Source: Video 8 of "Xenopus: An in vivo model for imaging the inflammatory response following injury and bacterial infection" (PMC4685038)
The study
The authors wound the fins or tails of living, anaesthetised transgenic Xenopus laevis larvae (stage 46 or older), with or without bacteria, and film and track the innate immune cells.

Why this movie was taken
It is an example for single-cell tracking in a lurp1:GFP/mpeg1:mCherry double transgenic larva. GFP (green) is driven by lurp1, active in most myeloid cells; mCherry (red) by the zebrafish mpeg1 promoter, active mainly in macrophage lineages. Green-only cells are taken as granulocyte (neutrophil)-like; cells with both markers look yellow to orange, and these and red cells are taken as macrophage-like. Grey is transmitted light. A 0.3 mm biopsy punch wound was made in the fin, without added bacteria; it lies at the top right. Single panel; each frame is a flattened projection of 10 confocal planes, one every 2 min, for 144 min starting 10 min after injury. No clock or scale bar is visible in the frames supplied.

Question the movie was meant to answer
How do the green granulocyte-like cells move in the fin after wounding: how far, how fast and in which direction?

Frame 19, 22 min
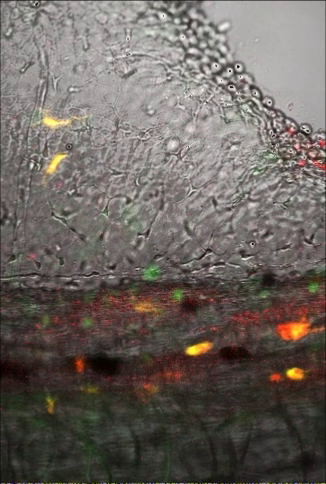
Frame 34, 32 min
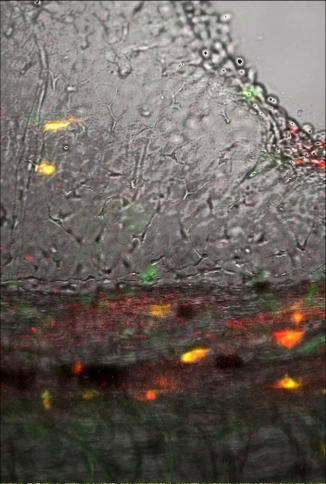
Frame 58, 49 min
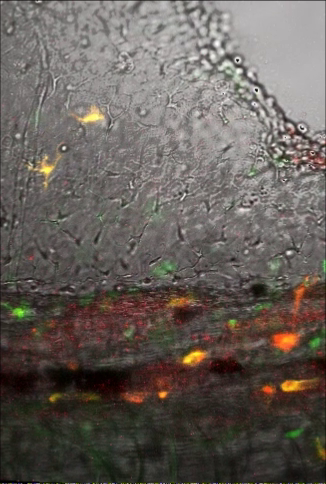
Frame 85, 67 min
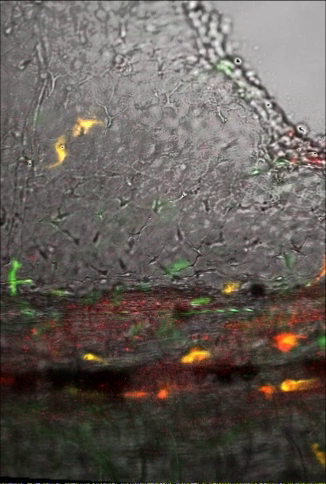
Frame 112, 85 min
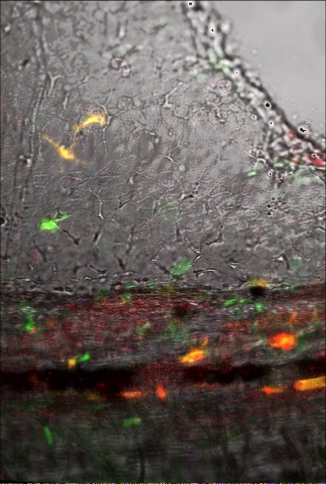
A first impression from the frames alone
The later granulocyte cluster forms on a stretch of base previously occupied by a macrophage-like cell, and a macrophage-like cell reappears there just before. Seen: a double-positive cell sits along this stretch until about 50 min, then crawls past it to the pigment patch. At about 121 min a strongly mCherry-positive cell lies directly against a bright lurp1-only cell there; at about 125 min an elongated one is just trunkward, and it is gone by 128 min. The dense lurp1 cluster then builds there at 134-138 min. Established: in mouse skin, perivascular macrophages can direct neutrophil exit from vessels. Inference: macrophages here may mark or prime an exit hotspot. The later cell could be a different one, or one carried by blood; a vessel branch point could gather both cell types.

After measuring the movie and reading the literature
Granulocytes gathered there before the macrophage-like cell reappeared
In one wounded tadpole, a macrophage-like cell crawled along the fin base where granulocytes later gathered, but granulocytes were already collecting there about 24 minutes before a second macrophage-like cell briefly appeared, so this movie does not show that macrophages mark the spot.

The tests this claim needs, many larvae with labelled vessels and macrophage depletion, cannot be run here. The one that could be run, whether earlier macrophage positions predict the later cluster, came out against it.

The sightings are mostly real. There are 72 independent time points. A double-positive cell rests in the fin base until about 44 min, then crawls to the pigment patch by 79-95 min. At about 120 min a strongly red object touches a bright green cell; at about 124 min an elongated one lies 23 pixels trunkward. Each is seen at one time point only. The dense green cluster builds at 132-138 min.

The implied order fails. Green cells begin collecting on this 60-pixel stretch at about 95 min and hold 44% of base green by 95-119 min; some step into the fin. The red cell thus arrives about 24 min after gathering starts. The place fits poorly too. The first cell rested about 45 pixels away; near the cluster peak a macrophage was present in 4 of 44 earlier time points. Across the base, occupancy does not predict green at 134-141 min, and most shifted maps do as well. Another gathering, on the left, had macrophages in 0 of 44 earlier time points.

Several measurements lean the other way. At 95-131 min the correlation is weakly positive (r 0.13-0.29), though not unusual. A long-occupied stretch on the right has a green peak at 119-131 min, although least green at 134-141. Within the stretch the green peak wanders, and at 119-131 min it sits where the red objects appear. Two of six one-time-point red events lie here, more than chance across the whole lower field but not clearly within the base strip.

The simplest account is shared anatomy: streaks suggest blood flow along the strip, and both cell types travel there. That is inferred; no vessel is labelled. The reverse, that an active site briefly holds a passing macrophage, remains possible. Cause is untested.

None of four other movies can test it. The source paper analyses only one fin granulocyte from this movie and reports extravasation without macrophage positions.

Published work leans the same way: in mouse cremaster, exit hotspots lie near mast cells, with no association with perivascular macrophages; in zebrafish larvae, macrophage depletion left acute neutrophil recruitment unchanged. What survives, in one larva, is a gathering stretch active about 40 min before its dense phase, which resembles known exit hotspots.

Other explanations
1. Macrophage marks or primes the exit point (the reader's idea), about 8%. For: a macrophage crossed this stretch at 46-59 min; weak positive correlation at 95-131 min; green peak near x 295 at 119-131 min in a long-occupied stretch. Against: no match at the cluster itself, order wrong for the second cell, macrophage-free gathering at x 20-60. A delayed effect cannot be excluded.
2. Reverse order: an already active vessel wall or gathered granulocytes hold or attract a passing macrophage/monocyte at about 120-124 min, about 17%. For: green cells are there first, the red one touches one, two sightings 4 min apart close together. Against: each lasts one time point; passage needs no attraction.
3. Artefact (bleed-through, compression), about 5%. Against: red peaks 3-4 times local background, equally bright green neighbours show little red.
Side questions, compatible with any of these: the two sightings may be one cell moving about 23 px (about 30 um; scale estimated from Fig. 2E) in 4 min, unproven because absent between; and a faint stationary lurp1-positive patch at about (165-185,275), present from frame 1, may be a cue or only a landmark.

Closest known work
Nearest opened: PMC9672103 (passages): mouse cremaster, TNF; neutrophil exit hotspots sit near perivascular mast cells and no association with perivascular macrophages was detected. Same question, other species and stimulus, vessel layers resolved. It cites Abtin 2014 (infected mouse skin, perivascular macrophages control neutrophil recruitment); Abtin itself (PMC4097073, id from memory) could not be opened.
PMC11661168 (opened, passages): zebrafish larval fin wounds; perivascular macrophages drive vessel leak, but macrophage depletion did not affect acute neutrophil recruitment. Nearest system; argues against the reading.
PMC6456621 (abstract only): preferred exit sites exist in vessels.
PMC4685038 (source, opened): Xenopus extravasation, no macrophage mapping. My one search for Xenopus papers found none linking the two.
Left as new: nothing established; only a single-larva coincidence.

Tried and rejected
Occupancy versus green density with all shifts and reversals, three bands and nine threshold pairs: no match at 134-155 min; weakly positive, not unusual, at 95-131 min. As a check that the map sees real features, it recovers the known green peaks and both long macrophage stays. Tracing red through every time point at 111-134 min: two isolated sightings only. My first claim that the right-hand stretch is a clean counterexample: narrowed, since it has a green peak at 119-131 min. Replication in mmc6, 7, 11, 12: not testable. Vessel branch point: not resolved.

